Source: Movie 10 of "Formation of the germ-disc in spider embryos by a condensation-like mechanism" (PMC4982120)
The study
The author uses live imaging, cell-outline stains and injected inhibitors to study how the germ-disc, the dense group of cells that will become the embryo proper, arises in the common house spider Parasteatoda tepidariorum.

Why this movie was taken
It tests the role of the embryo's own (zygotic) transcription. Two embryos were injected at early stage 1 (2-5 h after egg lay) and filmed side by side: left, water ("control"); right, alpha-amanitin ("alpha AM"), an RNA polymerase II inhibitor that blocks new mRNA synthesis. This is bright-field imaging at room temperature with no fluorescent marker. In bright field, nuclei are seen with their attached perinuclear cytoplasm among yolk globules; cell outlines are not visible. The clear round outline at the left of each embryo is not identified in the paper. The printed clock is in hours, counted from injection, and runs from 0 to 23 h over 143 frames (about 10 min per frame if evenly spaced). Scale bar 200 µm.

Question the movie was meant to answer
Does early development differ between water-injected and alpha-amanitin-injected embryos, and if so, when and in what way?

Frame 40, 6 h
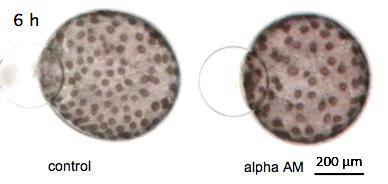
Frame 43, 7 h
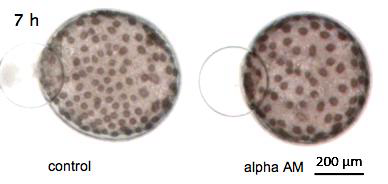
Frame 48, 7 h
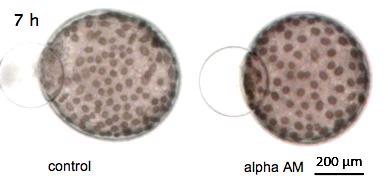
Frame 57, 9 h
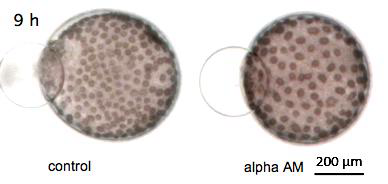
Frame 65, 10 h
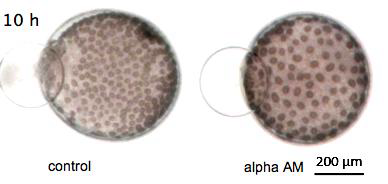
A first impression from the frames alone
The region that will form the primary thickening contains the last large cells to finish the fourth division. Frames: in the control's staggered fourth round, large, widely spaced islands persist on the far side while central ones are already small. The opaque clump then grows at this far margin from about frames 53-57. Established knowledge: in some other animals, cells that will move inside lengthen their cell cycle first. Inference: the slow cycle may mark thickening founders before any bulge is visible, so regional timing would be an early sign of polarity. The link is only regional, because no late cell can be followed into the clump, and large islands elsewhere were also late.

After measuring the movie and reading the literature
Large far-side spider cells were not late dividers
In one filmed spider embryo, all five countable cells on the side where the first thickening later appears divided early in the round they were thought to finish last, so the large cells seen there afterwards were already daughters.

The reader proposed that cells on the far side of the control embryo, where the primary thickening forms, finish the fourth visible division round last, and that a slow cycle marks thickening founders. The tests this needs most, tracing cells into the thickening and repeating it in other embryos, cannot be done here: no cell could be followed into the clump, and margin cells are too dark to score. What can be tested is the division order of visible cells, and it contradicts the claim.

I followed the control embryo frame by frame. In the fourth round 5 of 5 scored far mothers had split by frame 35, against 7 of 19 other cells; none of the five was in the latest quarter. The last divisions seen, at frames 38-40, were upper-central and left. The large far islands at frames 38-44 are therefore daughters. They do look bigger, but significantly so only at frame 44, not at 38 or 41. Several split again at frames 45-46, which probably looked like a late fourth round.

The reverse claim, that the far side leads, is weak. In the next round 5 of 9 far cells had split by frame 46, against 1 of 9 others, but 4 of 9 split at frames 48-51 like the rest. Distance from the clump does not predict timing in either round, and three scored cells near the clump split at frame 50. The fourth-round result survives most region cut-offs and one-frame scoring error, but it rests on one unblinded scorer and one embryo.

The clump sector is the darkest part of the margin from frame 41, at contraction, though only by about one standard deviation; obvious growth comes later, as the reader saw.

Other movies do not settle it. In Movie 1 the future thickening site is crowded by about frame 13, but its spacing equals that of a mirror patch at frame 11. In Movie 2 the thickening-side islands look large, as here, but division order is unresolved. Movies 7 and 8 mainly view the other side.

The source paper reports that the first asynchronous divisions coincide with contraction and that cells then cluster into the thickening. Fig. 5a and Fig. S4, which show this experiment, do not address division order, and Fig. 4 reports no difference in division number between embryonic and extra-embryonic cells. Later work dates symmetry breaking to uneven cell density soon after the 64-cell stage.

Seen: far cells that were visible did not divide late. Untested: founder identity, cause, and why the daughters look large. The best explanation is known asynchronous division misread by one round.

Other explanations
1) Thickening founders have a slow fourth cycle (reader), about 5%. For: larger islands at f44; similar look in Movie 2. Against: 0 of 5 scored far mothers were late. Unscored margin cells, which may be the true founders, keep it alive.
2) The thickening side leads the division rounds, about 8%. For: 5 of 5 against 7 of 19, then 5 of 9 against 1 of 9. Against: no relation to distance from the clump; cells near the clump split at f50 in the next round; 4 of 9 far cells not early; one embryo. Movie 1 crowding does not show earlier division: at frame 11 spacing in the patch equals the left mirror patch (41.2 and 41.7 px).
3) Viewing depth, injection side or focus shapes apparent size and timing: about 7% as the sole cause, and a likely contributor. Position is confounded with imaging geometry in one embryo.

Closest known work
Nearest: PMC4982120 (the source, opened): same asynchronous round at contraction and same early clustering; differs in giving no regional order of division. PMC9535882 (opened, passages): blastoderm of about 64 cells looks symmetric, symmetry breaks at about 15 h by uneven cell density, fuchi already one-sided at 13 h; no regional division timing in the passages read. PMC4618530 (opened, passages): cumulus cells internalise first in other spiders; no cycle delay in the passages read. PMC7082966 (opened): review, nothing relevant returned. Left as new: only an unreplicated far-side lead in one embryo.

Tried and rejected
Automated island counts after f50 are unusable (centre jumps 14-43). The margin-darkness statistic loses its reference sectors after f64. Movie 1 spacing: at frame 17, 35 px in the thickening patch against 44 and 54 px in two mirror patches, but no difference from the left mirror at frame 11 and wider than the patch below at frame 6 (56.5 against 50.6 px); 3-10 islands each, with false detections, so not evidence of early division. Sisters are not independent; averaging them weakens the next-round result to p=0.031.

